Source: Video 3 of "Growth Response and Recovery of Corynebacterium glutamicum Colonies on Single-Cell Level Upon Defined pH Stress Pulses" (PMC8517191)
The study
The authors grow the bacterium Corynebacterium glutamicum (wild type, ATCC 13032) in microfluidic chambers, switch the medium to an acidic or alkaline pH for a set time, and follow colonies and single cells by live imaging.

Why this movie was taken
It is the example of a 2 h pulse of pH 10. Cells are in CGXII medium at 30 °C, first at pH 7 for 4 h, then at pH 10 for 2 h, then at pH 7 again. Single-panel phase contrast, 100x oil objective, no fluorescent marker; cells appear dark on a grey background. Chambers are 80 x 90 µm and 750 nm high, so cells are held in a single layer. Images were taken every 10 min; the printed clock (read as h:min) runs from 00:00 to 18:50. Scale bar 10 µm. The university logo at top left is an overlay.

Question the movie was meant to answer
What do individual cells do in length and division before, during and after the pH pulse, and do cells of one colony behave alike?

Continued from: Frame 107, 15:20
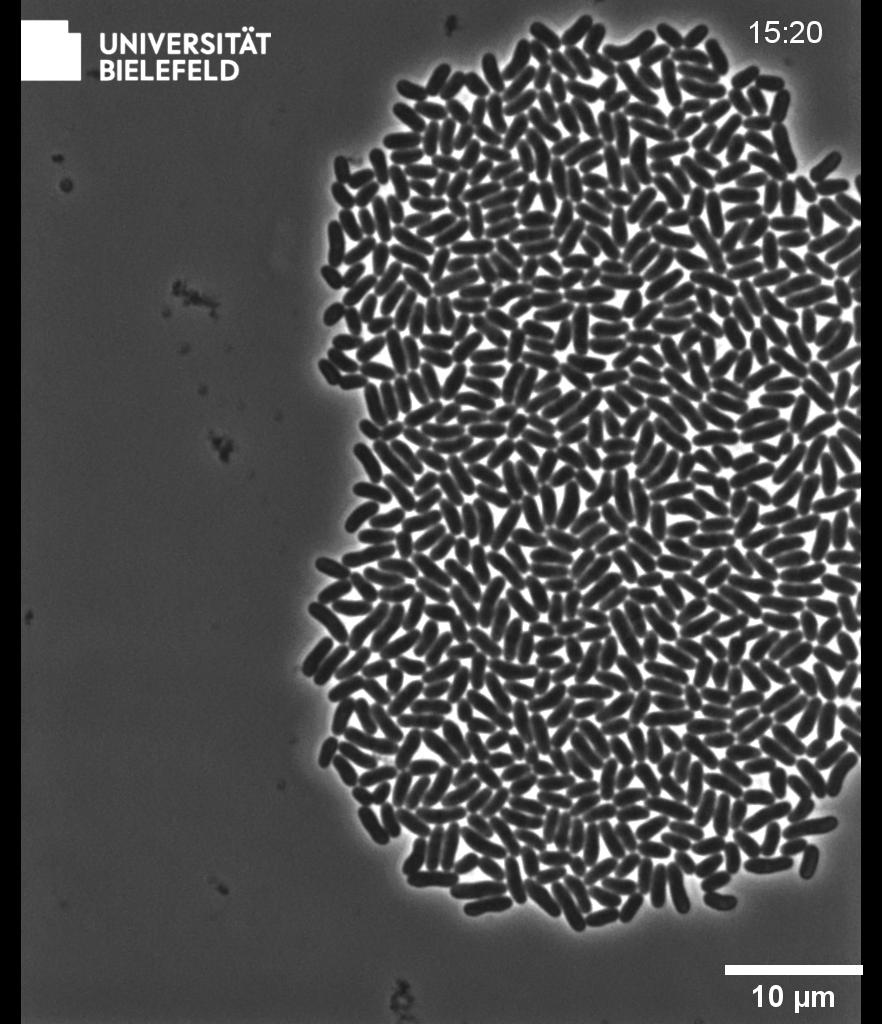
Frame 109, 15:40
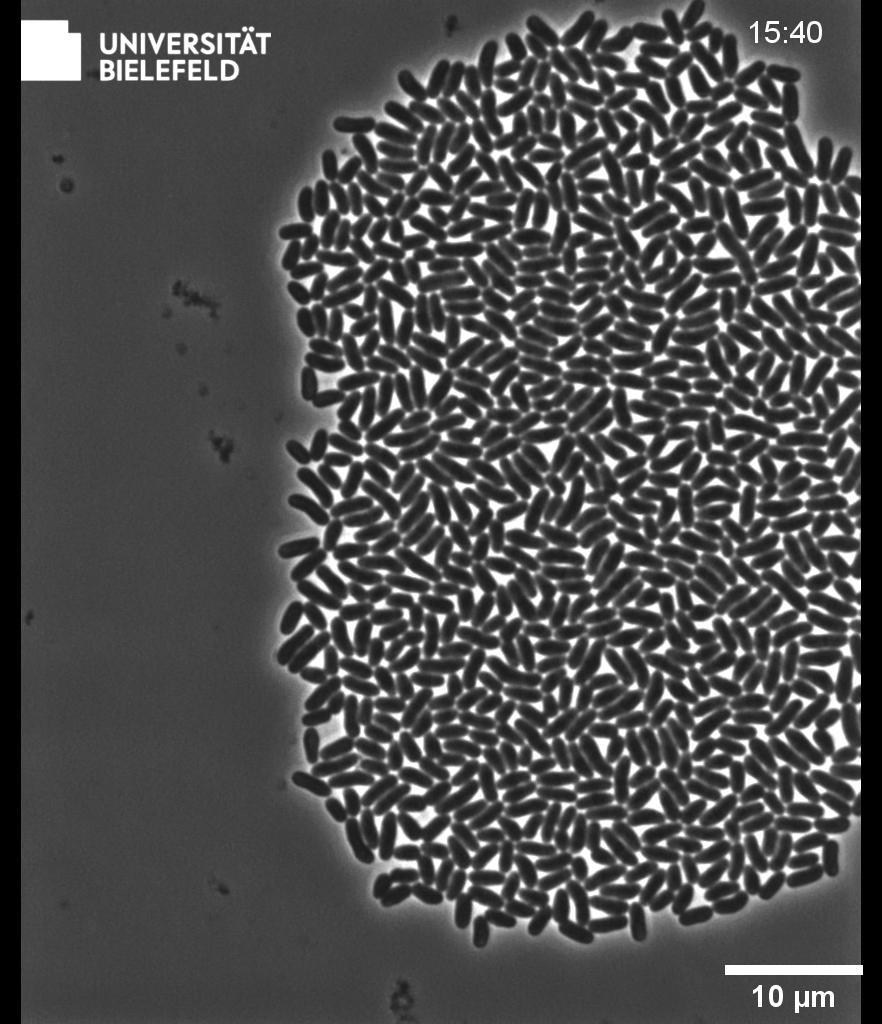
The merged families are squeezing new cells out through their waist, so the two-lobed mass is becoming a single body with a nearly straight flank. The waist advanced about 4.5 µm in 20 minutes, in two similar steps, against roughly 3 µm along the upper family's side, 2 to 3 µm along the lower family's, and about 1 µm or less at most of both ends. This fits the earlier idea that opposing growth relieves pressure across the shorter axis. Rods in the notch fan outward, and small gaps opened behind them, so they probably slid and swung out as well as lengthened.

On the opposite half, interior rods appear to shift the other way, which suggests the whole population spreads by growing throughout, rather than drifting toward open space.

A V-shaped pair at the waist by 15:40 suggests a recent division, whereas the two parallel rods on the lower family's margin are still undivided. Interior cells remain dark, so no delayed pH 10 damage is visible, but they are now about 10% shorter than rim cells, and shorter still at the deepest point. Deep cells probably divide at a smaller size as nutrients or space run short.

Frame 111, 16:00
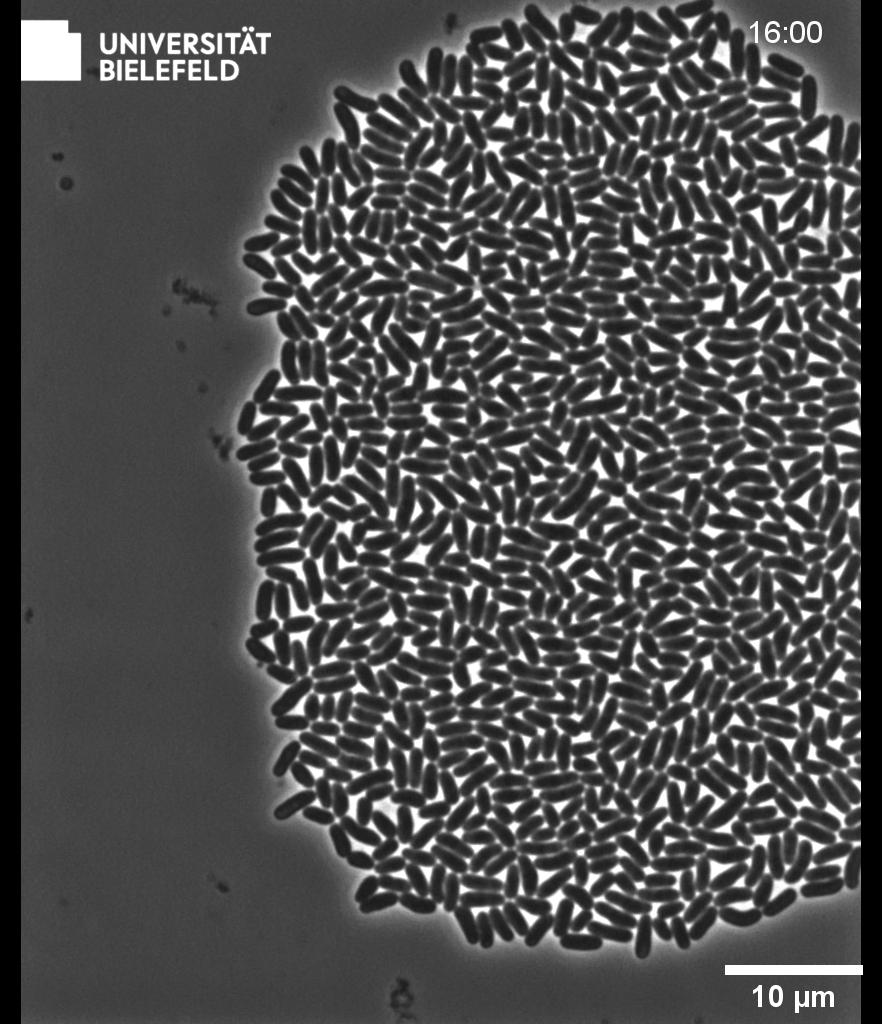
The merged families have pushed out their waist until it stands level with, or slightly beyond, the flanks, so the last trace of two colonies is gone from this margin. In 20 minutes the waist advanced about 3.5 µm (up to 5 µm in its deepest pocket), the upper family's side about 2.5 µm and the lower family's about 2 µm, while the lower end gained only about 0 to 1.5 µm. Sideways spread thus persists even without a deep notch to fill, as expected if the families still press on each other along their common axis.

The two parallel rods on the lower family's margin probably divided by 15:50: four short, splayed cells now occupy their place. They seem to have split almost together, again hinting at a shared birth time. Other margin rods swung markedly, probably through pushing or neighbours' snapping, and small pockets opened and refilled.

Interior cells remain dark but stay roughly 10% shorter than those near the rim, so crowding or nutrient supply probably limits their size while the population as a whole keeps expanding.

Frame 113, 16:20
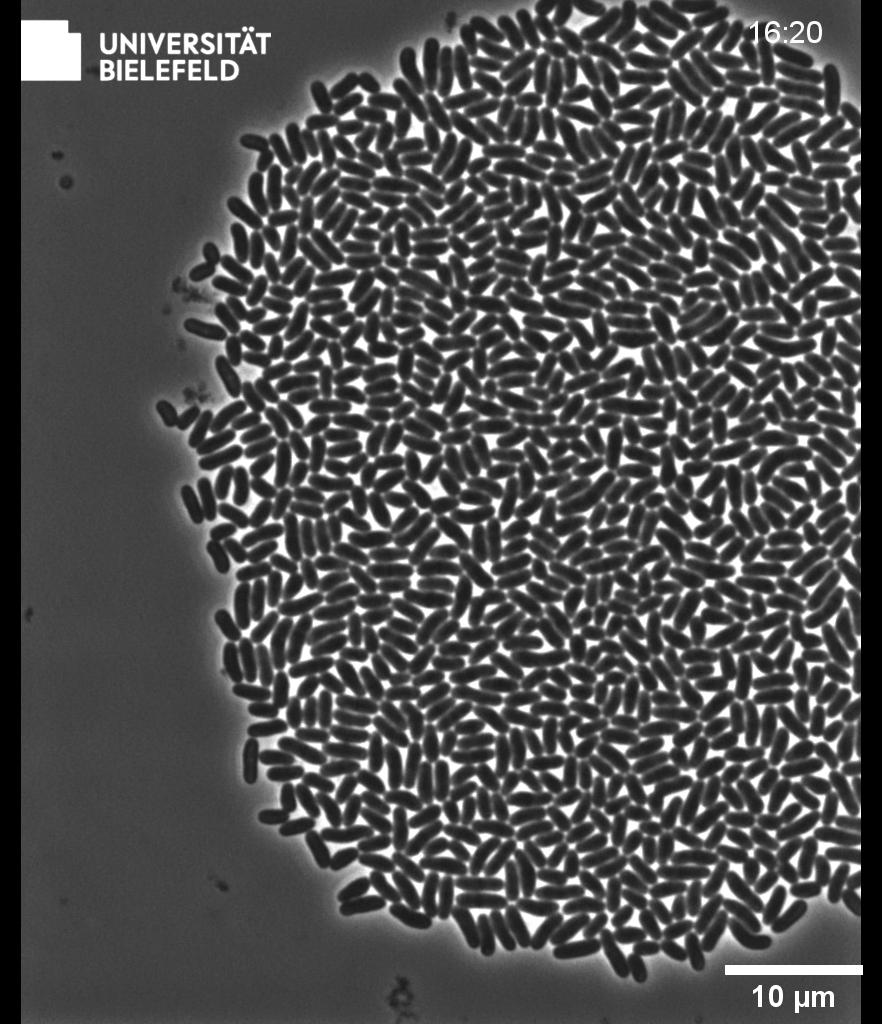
The merged families are now one rounding population whose waist bulges past both flanks, so the sideways flow is more than the filling of a notch. In 20 minutes the waist moved out about 4 to 6 µm, similarly in each ten minutes, against about 2 to 4.5 µm on the upper family's side, 1 to 3 µm on the lower family's, and mostly under 1.5 µm at the lower end. In a monolayer that grows throughout, each rim cell is carried by all the growth behind it, so a rising edge speed needs no faster division. The two families' opposing push probably steers it sideways, though resistance beyond the view is possible.

Outer rods have little holding them, and several now jut out singly or as splayed pairs. On the upper family's side, a rod present at 16:10 had probably snapped into a V by 16:20, as had another on its upper rim. Interior rods remain dark but are now about 10 to 20% shorter than rim rods, the deepest most of all. Because rim cells keep their length, this looks like a local effect of crowding or supply rather than incomplete recovery from pH 10.

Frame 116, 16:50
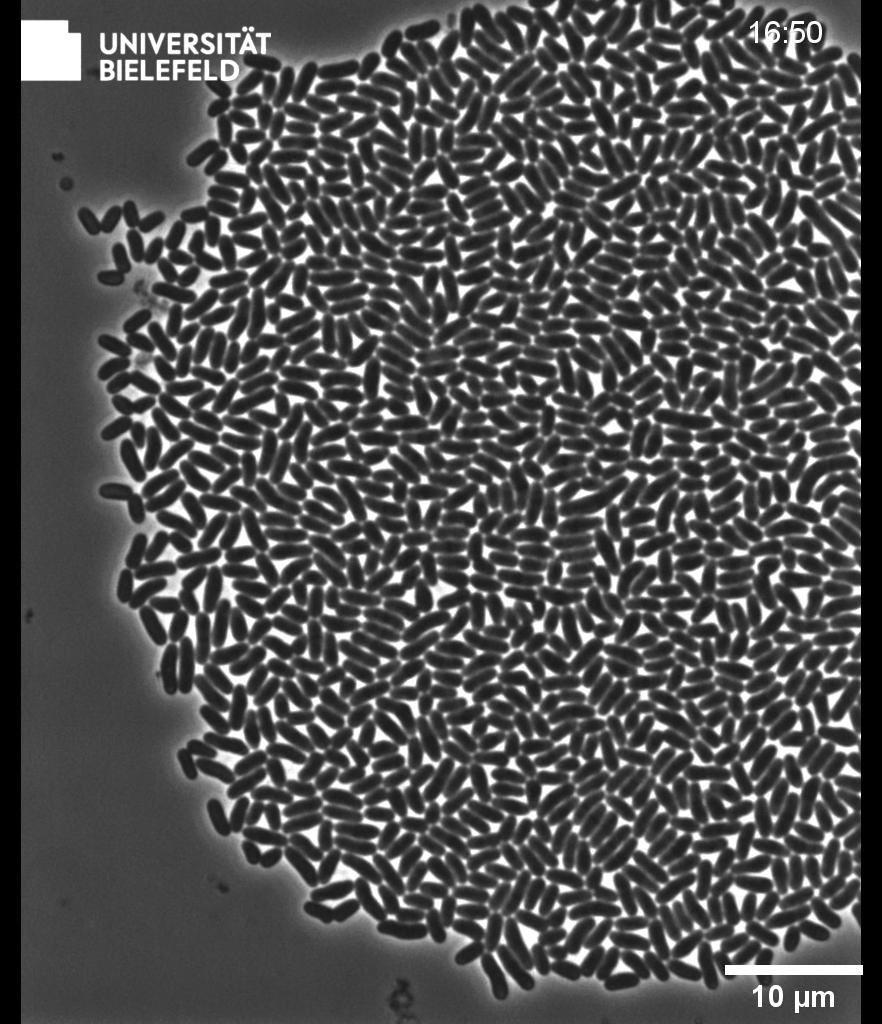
The population keeps growing as a whole, and its loosely held rim is starting to break into loose outgrowths. In 30 minutes the waist moved out about 4 to 6 µm, the upper family's shoulder up to about 7 µm, and the lower family's side about 2.5 to 4.5 µm, against mostly 0 to 2 µm at the lower end.

On the upper family's side, about eight cells in zigzags and Vs stand clear of the rim by 16:50, their tip nearly 6 µm further out than ten minutes before. Growth cannot make so many cells that fast, so existing sisters were probably pushed and unfolded outward, though arrival from open space is not excluded. A constricted rod lying free nearby at 16:40 has probably snapped into a V.

Two parallel rods low on the flank lengthened together from about 3.1 to 3.9 µm without dividing. That implies doubling in about 90 minutes, which supports sustained recovery from pH 10 at single-cell level.

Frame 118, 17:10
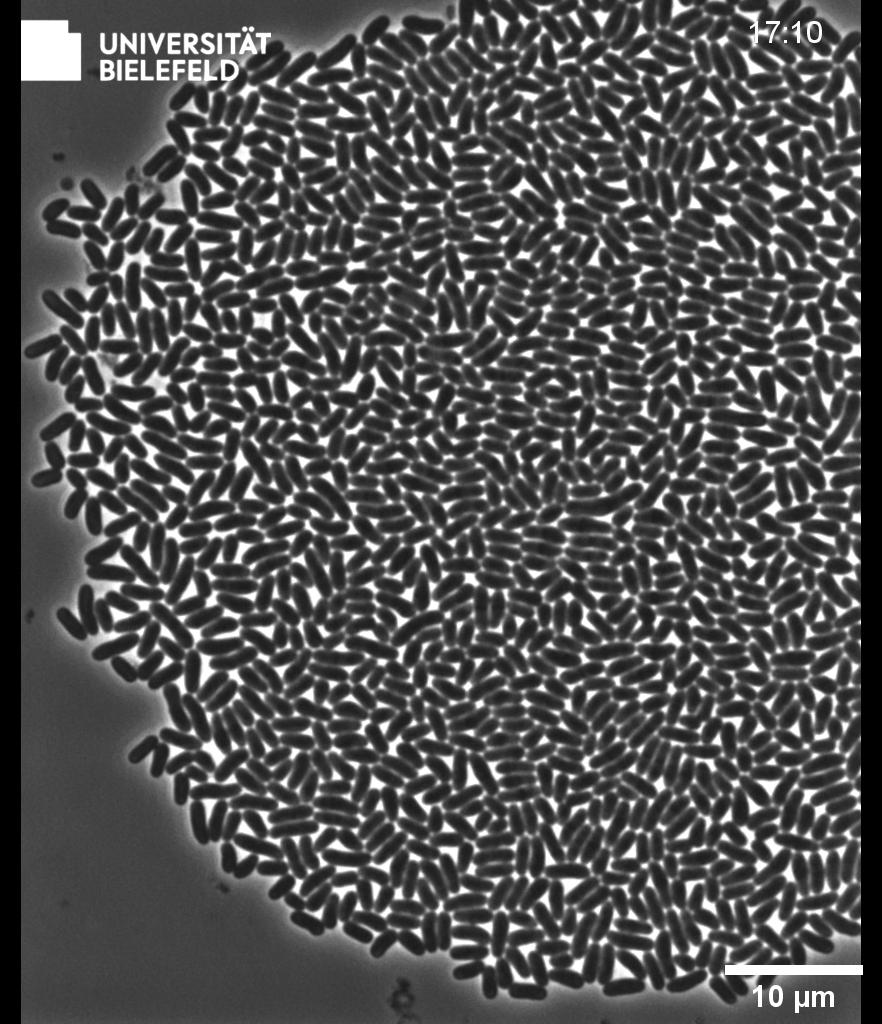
The population is still growing throughout, and the bulk has caught up with the loose outgrowth on the upper family's side. In 20 minutes the waist and upper family's flank mostly advanced about 4 to 5 µm, the lower family's side about 1.5 to 3.5 µm, and the lower end less than about 1 µm. The outgrowth's tip gained only 2 to 3 µm, so its cells now form part of a ragged rim. This corrects my impression that the rim was breaking up: cells pushed ahead are overtaken by growth behind them, though they still swing and splay freely.

The two parallel rods low on the flank had probably both divided by 17:00, since short, angled cells occupy their place. That fits their matched lengthening and again suggests a shared birth time.

One rod near the centre lengthened from about 5.5 to nearly 6 µm without splitting; it shows no constriction and looks like a single cell. Its neighbours go the other way, with medians near 1.6 µm in the deep interior against about 1.9 µm at the rim. The deep interior therefore holds unusually small cells and at least one that fails to divide.

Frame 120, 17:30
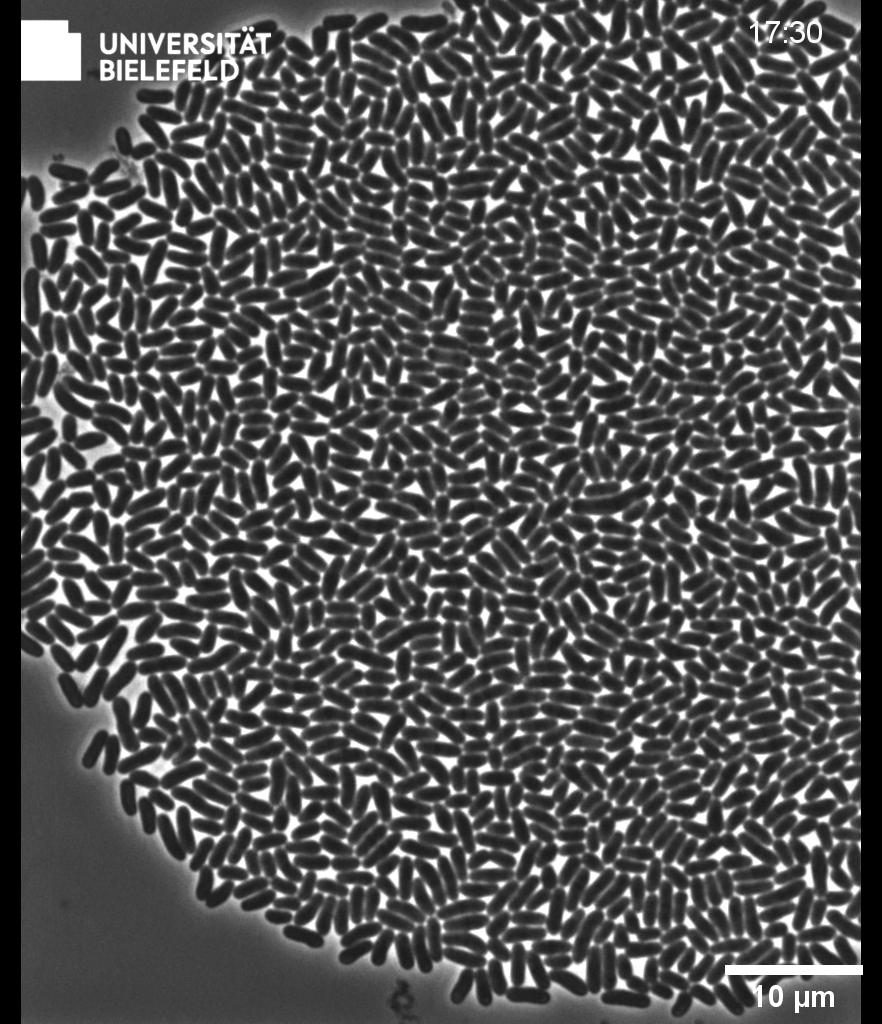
The merged families keep spreading sideways, and their flank now passes out of view along about 35 µm, so the speed of the foremost rim can no longer be measured. Where the rim is still visible, a splayed pair low on the flank was carried outward about 3.5 µm in 20 minutes and the upper shoulder moved about 2.5 to 3 µm, while the lower end gained less than 1 µm.

The unusually long rod near the centre shifted only about 0.5 µm. This fits a population growing throughout, where displacement accumulates toward the rim. That rod is now about 6 µm long, barely longer than at 17:10, with no constriction or split, so its elongation seems to be stalling as well as its division.

By 17:30 a pocket several micrometres across had opened just behind the waist, with a few cells lying loosely in it. Rods there probably slid apart and rotated, since no lysed remains are evident. Most cells stay dark. Those deep inside remain shorter than those near the rim, so growth is sustained but cell size now depends on position.

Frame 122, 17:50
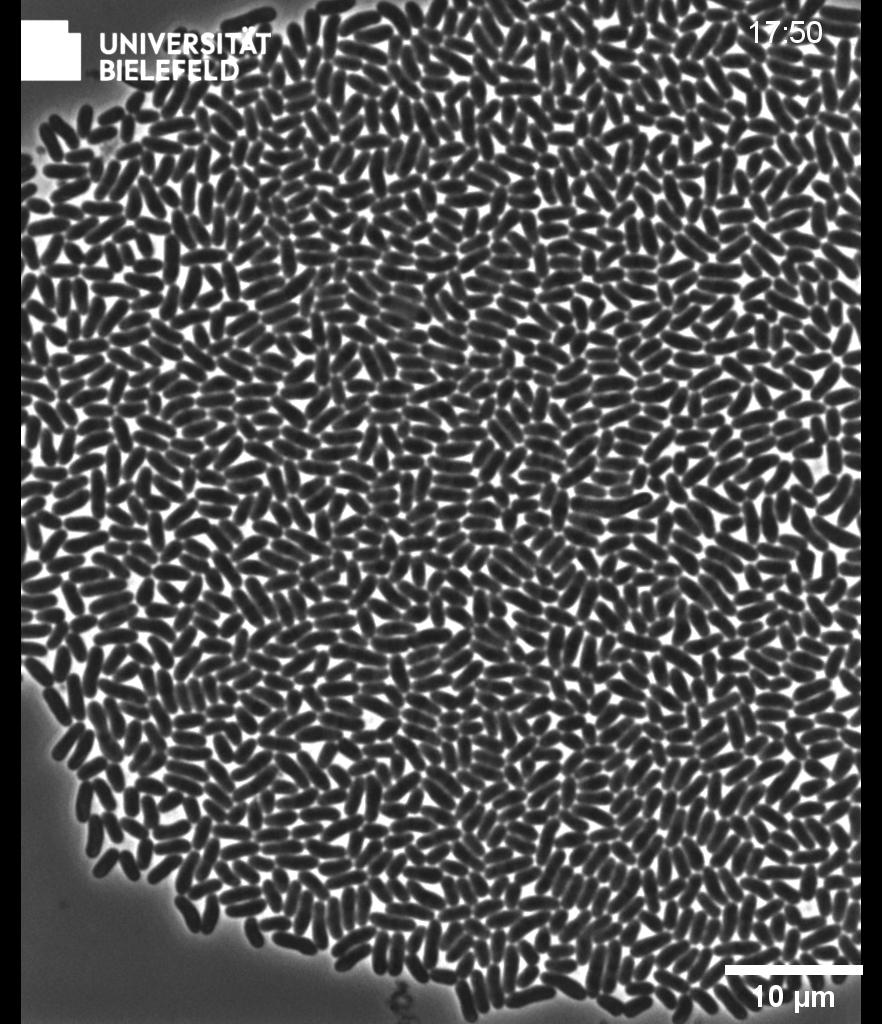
The crowded population briefly gave way on the side away from the waist, then grew back together. By 17:40 a space roughly 10 µm across, with a few loose cells in it, had opened among packed rods at the limit of view; by 17:50 it had filled. Uniform growth cannot open such a gap, so cells beyond the view probably slid away, perhaps out of the chamber. One rod inside looked pale in the middle, possibly tilted or damaged, but no clear remains of mass lysis are evident.

The upper shoulder and lower end moved only about 0.5 µm or less by 17:40, then about 3 and 1 µm in the next ten minutes. This fits released pressure, with growth first taking up slack before pushing the rim again. Rods flanking the gap pointed into it, as expected if they were squeezed inward. The earlier pocket behind the waist had closed by 17:40.

The unusually long central rod is still about 6 µm, as at 17:30, with no clear split, while most of its neighbours are short.

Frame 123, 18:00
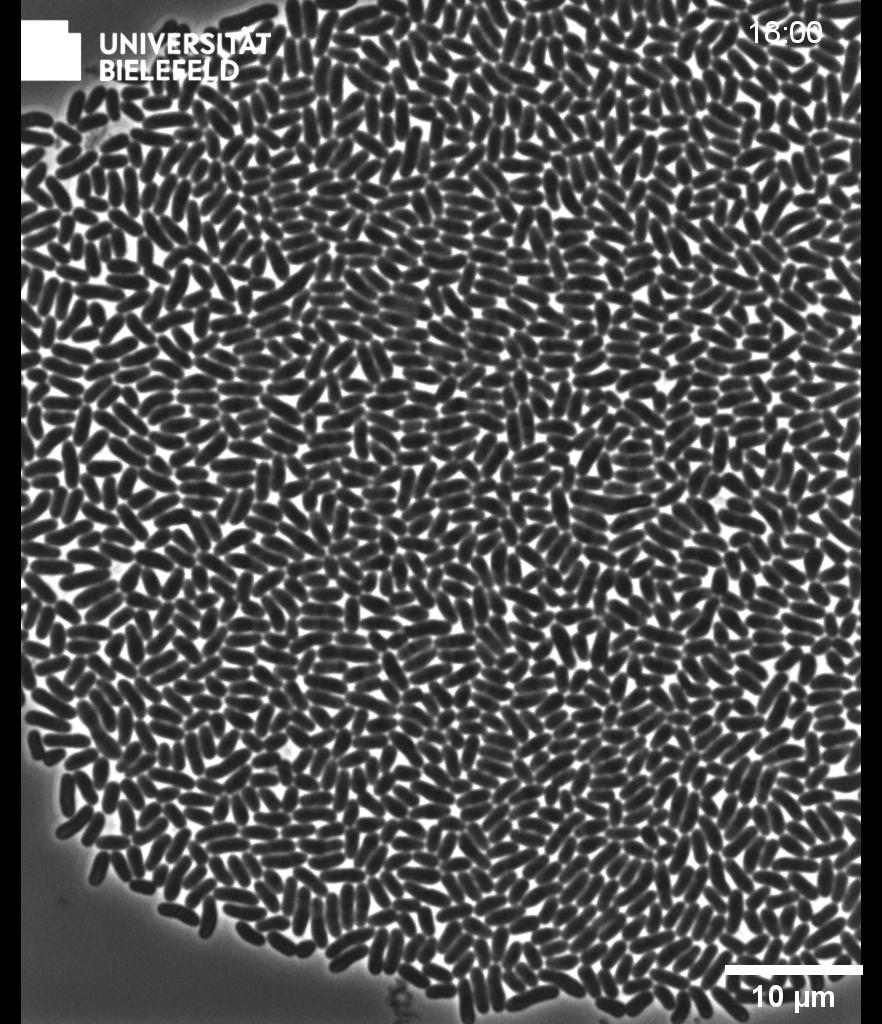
The merged families keep growing in the interior, and the new volume still leaves mainly across the visible flank. Near it, recognisable groups of rods kept their arrangement while being carried outward about 1.5 to 2 µm in ten minutes. The central long rod and the lower end shifted by less than about 0.5 µm, again fitting displacement that accumulates toward the free side. The gap that closed at 17:50 has not reopened, so that release was brief.

Two parallel rods within the flank lengthened together from about 3.3 to 3.6 µm without splitting, roughly what an 80 to 90 minute doubling predicts. A nearby two-lobed rod, about 4.5 µm long, remains joined at its waist. It is probably in late division, with neighbours perhaps hindering its snap, although two cells end to end would look similar. At the less confined lower rim, a V-shaped pair instead opened wider.

The central long rod still shows no clear split and no measurable lengthening.

